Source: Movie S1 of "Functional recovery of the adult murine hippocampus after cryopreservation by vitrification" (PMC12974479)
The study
The authors load adult mouse brain slices stepwise with a cryoprotectant mixture called V3 (dimethyl sulfoxide, ethylene glycol, formamide and polyvinylpyrrolidone), cool them to liquid-nitrogen temperature, rewarm them, wash out the V3 and test the tissue. They vary the peak V3 concentration and the speed of rewarming.

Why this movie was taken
It belongs to a series comparing V3 concentrations during slow rewarming. This slice was loaded to 45% w/v V3, the lowest V3 loading in the series. It is a horizontal brain slice containing the hippocampus (350 µm thick in the methods), lying on a mesh and covered with isopentane at about -160 °C before rewarming. There is no dye or fluorescent marker: it is a single stereomicroscope view lit from behind, so tissue that lets light through looks clear and tissue that scatters light looks dark or opaque. Mesh size 74 µm. Frame timing and the temperature during the movie are not given.

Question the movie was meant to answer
How does the look of the slice, including its transparency, change or not change during slow rewarming after loading with this V3 concentration, and is there evidence of ice?

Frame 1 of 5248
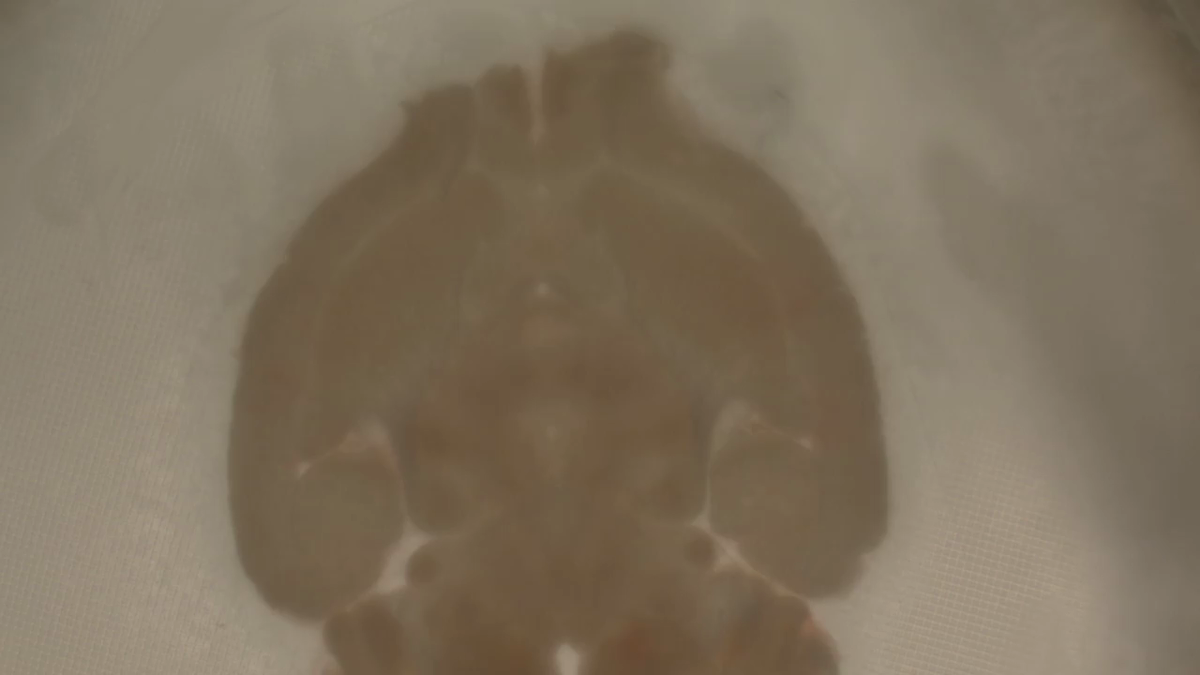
This is an adult mouse brain slice in which neurons, glia, myelinated axons and vessels sit in water partly replaced by V3. Normally that water supports membranes, synapses and ion gradients, but at these temperatures metabolism and signalling should be arrested. Dimethyl sulfoxide, ethylene glycol and formamide enter cells and interfere with water ordering into ice; the polymer polyvinylpyrrolidone should stay largely outside cells. With enough solute, cooling can turn the remaining water into a glass; with too little, ice forms during cooling, scatters light and may damage membranes. The experiment tests which side of that line 45% V3, the series' lowest loading, falls on.

The slice already looks ice-filled rather than glassy. It is evenly dim and hides the mesh behind it everywhere, and cortex and striatum are darker than the fibre tracts between them. In ordinary unfrozen slices myelin makes tracts the darker tissue, and in the study's companion movie the vitrified 65% slice has dark tracts and mesh showing through its cortex. Companion slices loaded to 52% and 53% instead turn opaque with pale tracts once they crystallise, as here. Ice therefore very probably formed during or soon after cooling, too finely and evenly for single crystals to show. Haze over the surrounding mesh, probably bath or frost, may soften contrast.

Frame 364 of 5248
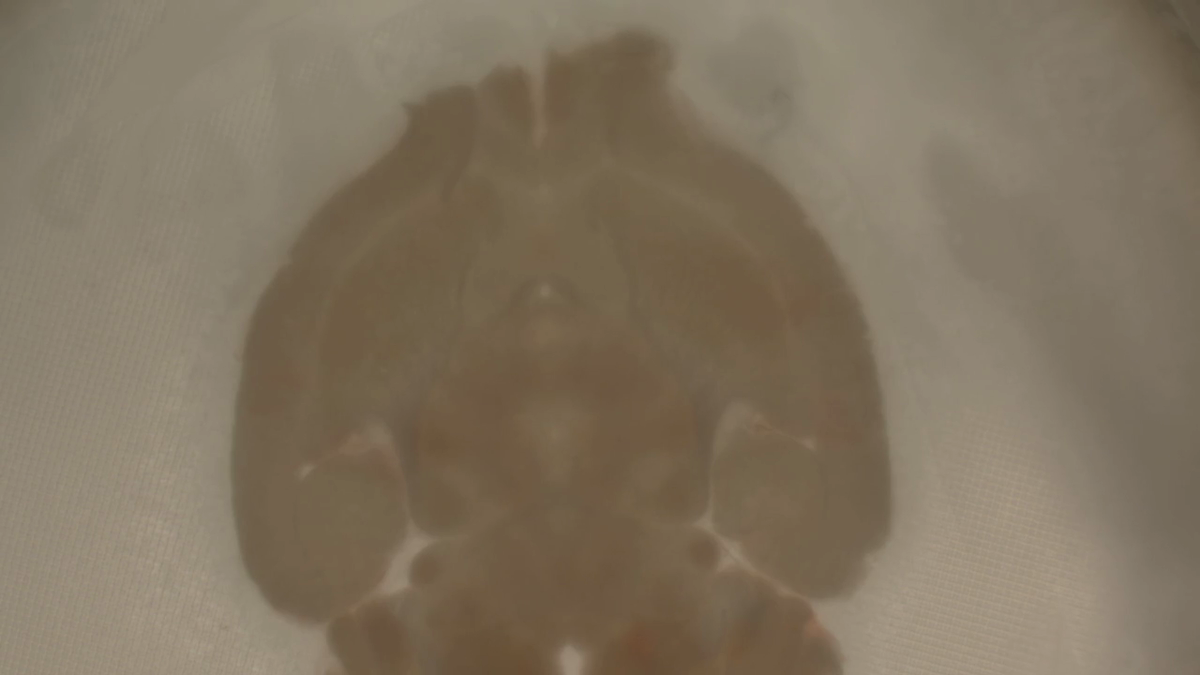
The ice-filled slice changes very little over this interval. Cortex, striatum and septum pass a few percent more light, within what thinning haze could do, the hippocampus hardly changes, and the fibre tracts keep their relative paleness. No opaque front or patch starts at the pial edge or along the ventricles, as would be expected if glassy tissue were now crystallising. The slight drift involves the whole slice, so it does not show swelling or shrinkage.

The solution between the crystals is probably still glassy or very viscous. Ice crystallising out of a solution leaves the solutes concentrated in the unfrozen part, which can itself become a glass at low temperature (PMC7923164), and crystals held in it can neither grow nor melt quickly. With no temperature reading, this stability shows only that warming has not yet gone far enough to alter the ice visibly.

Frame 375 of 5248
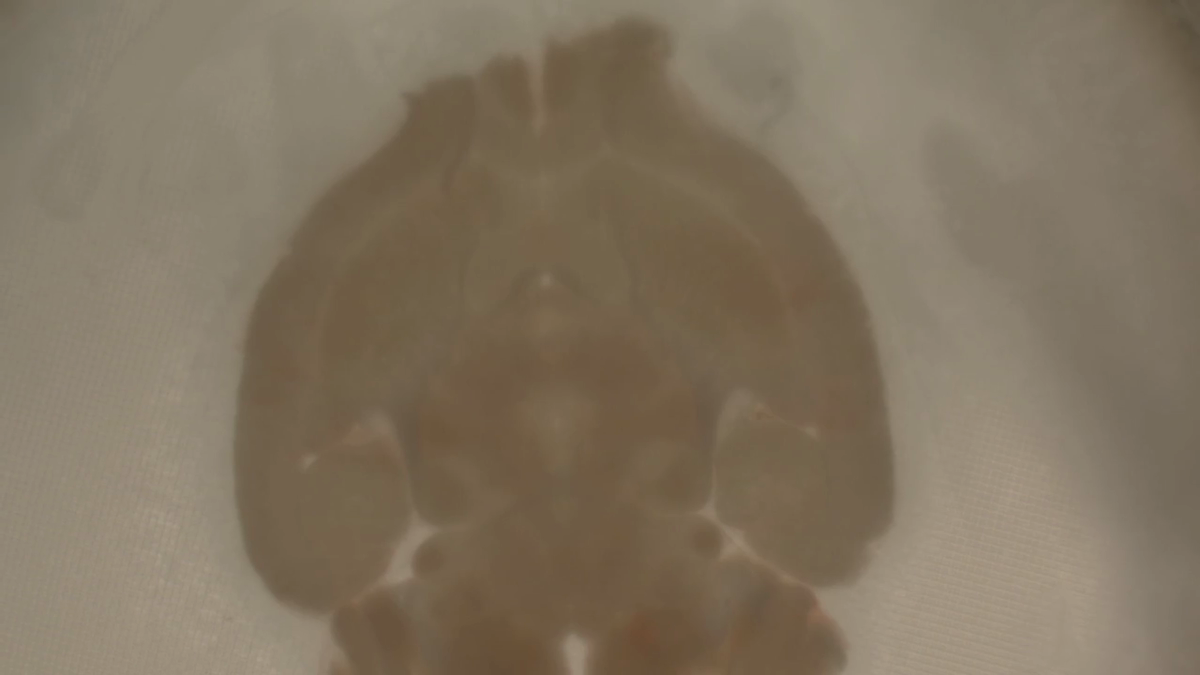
The slice shows no visible change in its ice state over this very short interval. Cortex, striatum, thalamus and hippocampus keep the same relative transmission, the fibre tracts stay paler than the grey matter around them, and the ventricular clefts remain open and bright. Nothing suggests that a crystallisation front is crossing the tissue or that ice is melting out of it.

The whole slice shifts slightly toward its anterior end while its width and the spacing between regions hold. The stray fibre and the blotchy shadows outside the tissue shift by about the same amount, so the preparation has moved as one piece relative to the camera, and the tissue is not swelling, shrinking, cracking or sliding on its mesh. The shadows therefore probably travel with the dish or its bath rather than lying in the microscope; the slightly softer mesh probably reflects movement or focus.

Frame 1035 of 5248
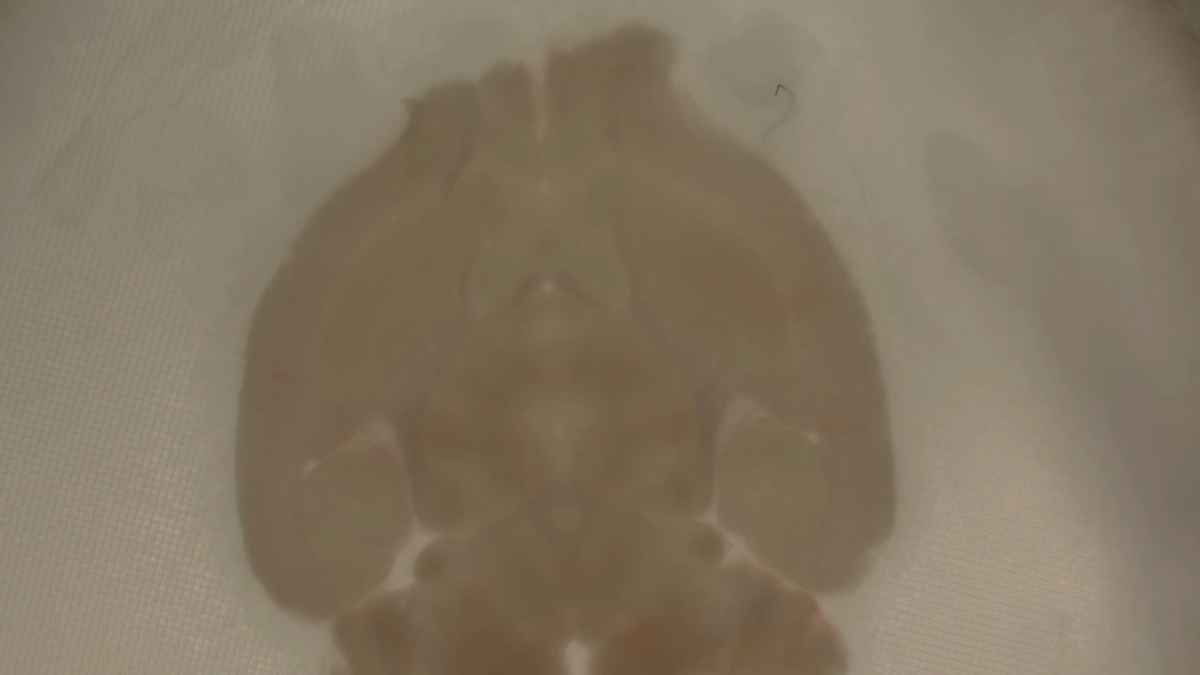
The slice is slowly losing optical contrast between its grey and white matter, with no ice front. Cortex and striatum lighten most, by about 6 to 7% relative to the lit field, the hippocampus less, and the midbrain least, so the pale fibre tracts beneath the cortex fade into their surroundings. Focus blur is unlikely to explain this, because the mesh beside the cortex sharpens over the same interval, and the field outside the tissue does not brighten overall, which argues against camera exposure. The change is gradual and spread across regions, with no opaque patches or moving boundary of new ice.

Warming is probably reducing scattering by ice already in the grey matter, either because a little of it melts into the unfrozen V3-water or because small crystals merge into fewer, larger ones. Shifting refractive indices of V3-water and myelin lipid could add to it. The mesh remains hidden behind the tissue, so much ice must still be present. The outline and ventricular clefts hold, giving no sign of swelling, shrinkage or cracking.

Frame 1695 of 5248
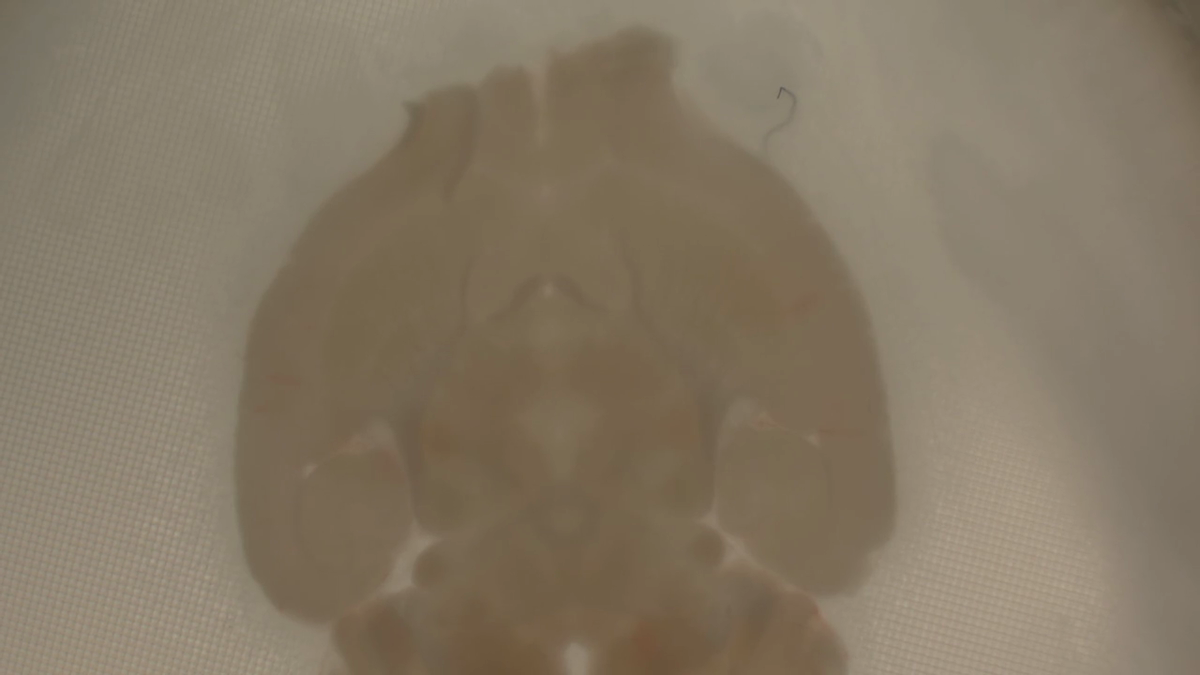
Cortex, striatum and hippocampus are converging optically, continuing the slow change seen before. All of them lighten, but the regions that began darkest lighten most: the striatum loses its darker tone, the pale tract beneath the cortex weakens further, and the hippocampal regions end only slightly paler than nearby cortex. Thalamus and midbrain lighten too but remain the darkest tissue, and the paler midline survives. The borders of the septum begin to stand out as darker lines. Blur cannot explain this, because the surrounding mesh keeps sharpening as its haze thins, probably through clearing in the bath or of frost.

Unequal lightening is more than overall brightening, so regional scattering is probably changing. Ice in water-rich grey matter may be melting slowly or coarsening as the slice warms, while lipid-rich tracts, which hold less water, have less ice to lose; a shifting refractive-index match with myelin could contribute. The mesh stays hidden behind the tissue, so melting is far from complete. No opaque front appears, and the steady outline and open clefts show no cracking or swelling.

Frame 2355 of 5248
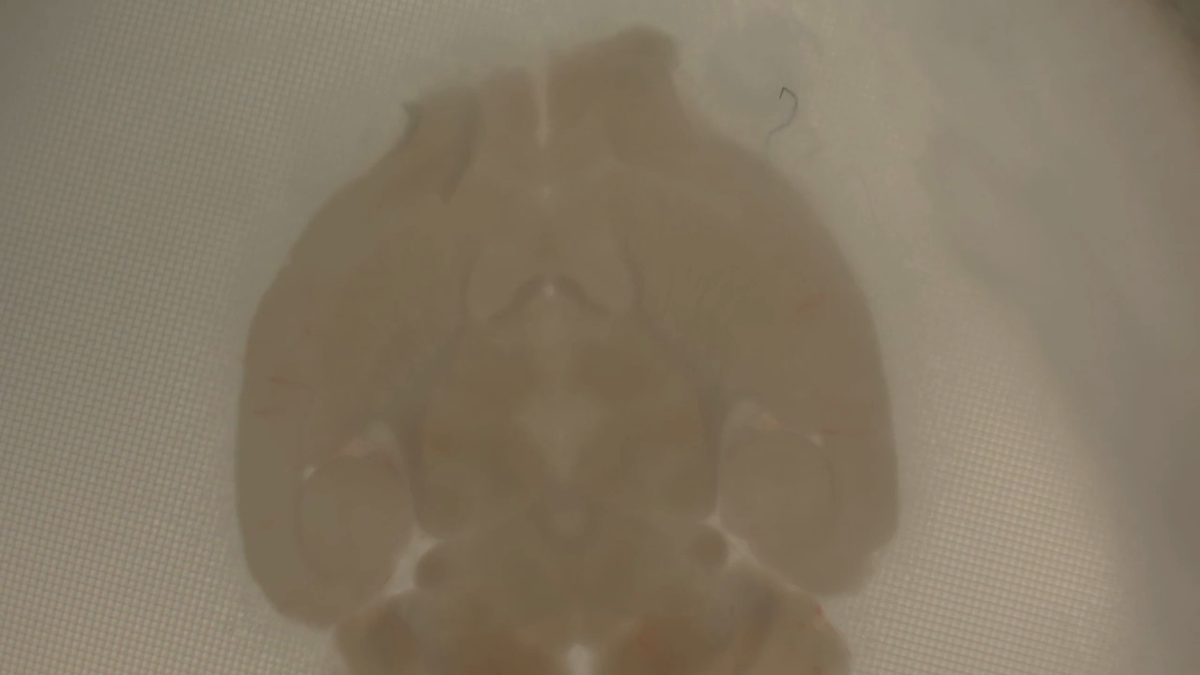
The slice is now regaining regional contrast, but in a different pattern from the start, and still without an ice front. Cortex, striatum and hippocampus keep lightening at a slow, steady pace, and thalamus and midbrain lighten as well but remain darkest. The septal borders, a curved line within each hippocampus and faint streaks in the striatum, probably its myelinated fibre bundles, emerge as dark structures on a paler ground. Thinning bath haze may account for some of the added sharpness, but would not turn myelinated structures from pale to dark.

Ice in the grey matter is probably still melting slowly into the surrounding V3-water, so that myelin is starting to scatter more than the tissue around it, as it does in unfrozen slices. A changing refractive-index match between V3-water and lipid could contribute. The mesh remains hidden behind the tissue, so this is not frank clearing. The outline and ventricular clefts hold, with no visible cracking or swelling.

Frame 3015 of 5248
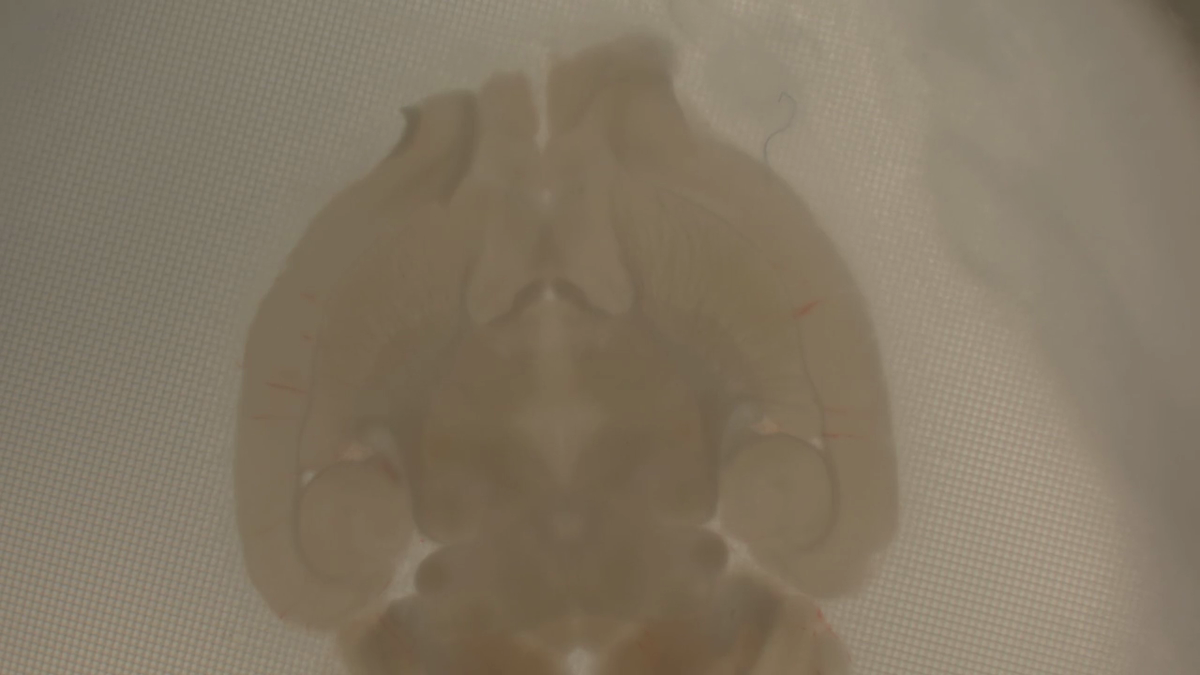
The grey matter is scattering less light, so deeper anatomy is emerging. Cortex lightens most, by roughly 6 to 9% relative to the lit field and faster late in the interval, while thalamus and midbrain hardly change. Vessels in the cortex, probably coloured by haemoglobin in trapped red cells, stand out more strongly. Striatal fibre bundles, the septal borders and the curved band around each hippocampus also sharpen. A thin dark line now continues from this band into the deep cortex. It appears on both sides along an anatomical boundary, so it is probably external capsule or a tissue cleft rather than a new fracture.

Several tracts that began paler than grey matter are now darker, as in ordinary unfrozen slices. Clearing bath haze adds sharpness but cannot alone reverse that contrast. Ice melting into the surrounding V3-water is the likeliest cause: in the study's companion movies, slices loaded to 0% and 53% make the same change from pale to dark tracts on warming, whereas the vitrified 65% slice shows dark tracts throughout. The mesh stays hidden behind nearly all of the slice, so melting looks incomplete. Tissue size holds steady.

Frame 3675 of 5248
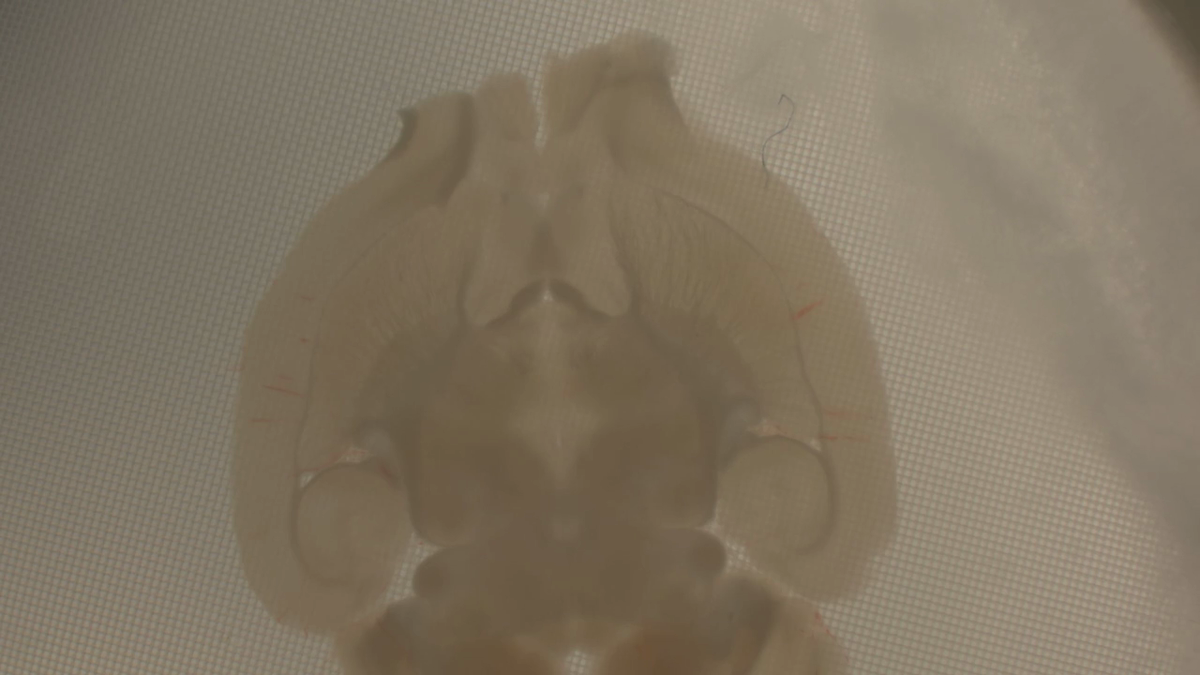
The grey matter clears quickly in the first half of this interval and then stops. Cortex, striatum and hippocampus lighten to about frame 3300, cortex on one side by some 7%, and stay level afterwards relative to the lit field, while thalamus and midbrain hardly change. Over the same span mesh becomes visible through cortex, striatum, hippocampus and the pale thalamic midline, showing that light now crosses them with little scattering. Haze beside the opposite cortex is not clearing then, so it cannot explain the change. The later dimming affects the background equally and is not renewed opacity.

The last visible ice in the grey matter is probably melting. In partly frozen solutions the amount of ice falls as temperature rises (PMC7923164), and it is used up once the whole solution reaches its melting point, which would give such an abrupt end. Myelin is then left as the main scatterer, so striatal bundles and external capsule stay dark. The capsule line now runs from the hippocampus round the lateral striatum toward its front on both sides, without widening, which makes a spreading fracture less likely. The outline is stable, but that does not show that membranes or synapses escaped ice damage.

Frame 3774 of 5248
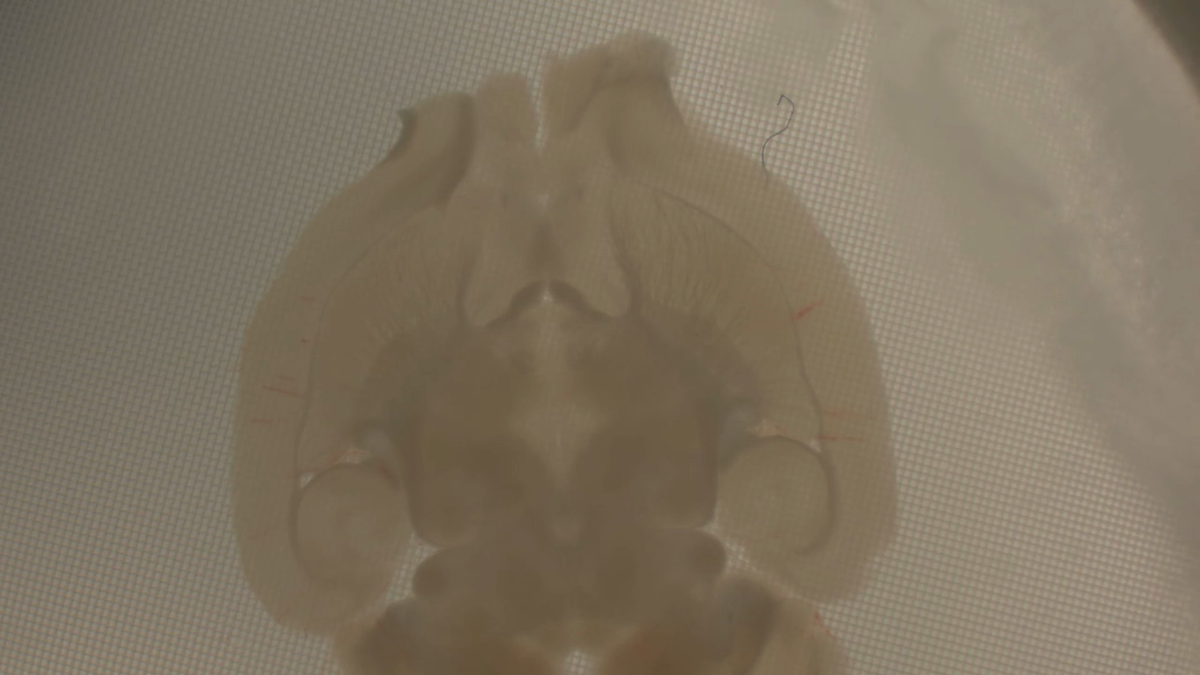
The slice shows little further change over this short interval. Cortex, striatum and hippocampus keep the translucency they had gained, while thalamus and midbrain remain darker. A slight dimming of the tissue matches that of the field outside it, so it reflects the lighting or camera and not returning opacity. Small gains in crispness cannot be assigned to the tissue, because haze is also thinning outside it. Mesh still shows through cortex, striatum and hippocampus, which supports the reading that light now crosses this tissue with less scattering.

This steady state fits grey matter whose visible ice has already melted: slow dissolution would be expected to keep brightening the tissue relative to its surroundings, and it does not. A few small crystals could remain unseen. The dark thalamus and midbrain do not require leftover ice, since the vitrified 65% slice in the companion movie has an equally dense thalamus that hides the mesh. The steady outline and clefts show no gross swelling or cracking.

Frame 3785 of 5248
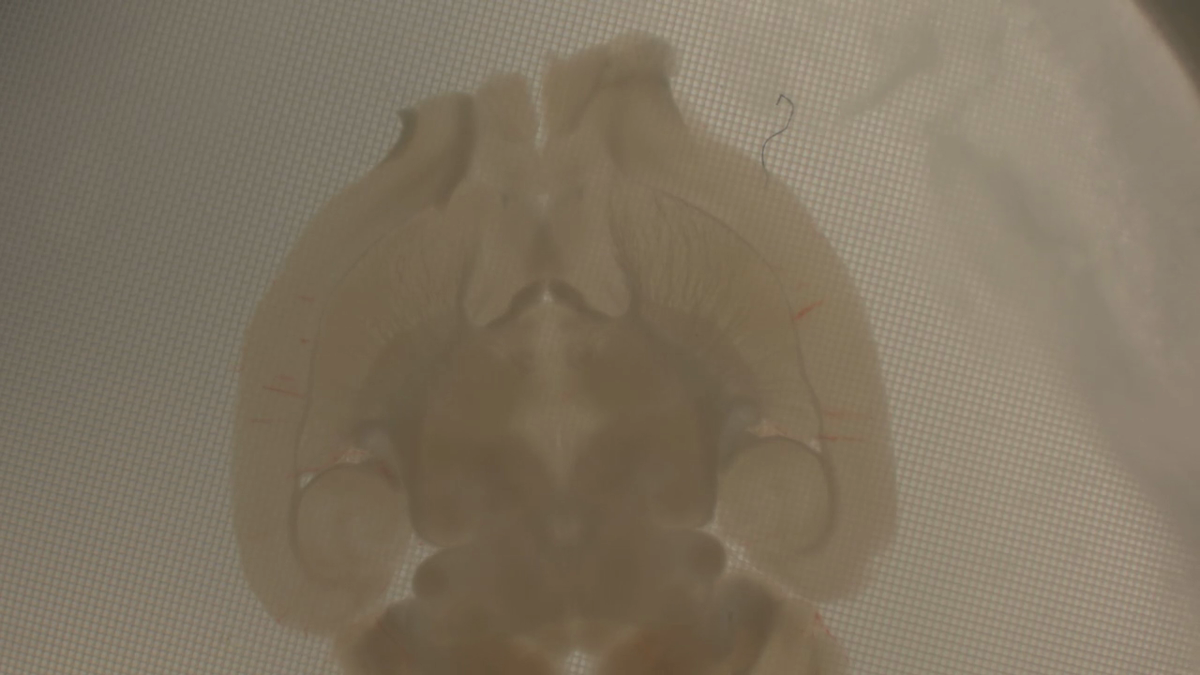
The slice shows no visible change in its ice state over this brief interval. Cortex, striatum and hippocampus keep the translucency they had gained, thalamus and midbrain stay darker, and the mesh texture persists through the clearer regions. The cortical vessels, external capsule and ventricular clefts hold their positions, so there is no sign of swelling, shrinkage or cracking.

What changes is outside the tissue: the haze beside the cortex shifts and retreats within a few frames while the slice and mesh stay still. That places it in the bath or on a surface above the slice, perhaps as drifting frost or condensate, and rules it out as ice growing from the pial edge. It also means that small gains in sharpness now say little about melting. The grey matter has already settled, so any ice left in it is too little or too fine to register in this view.

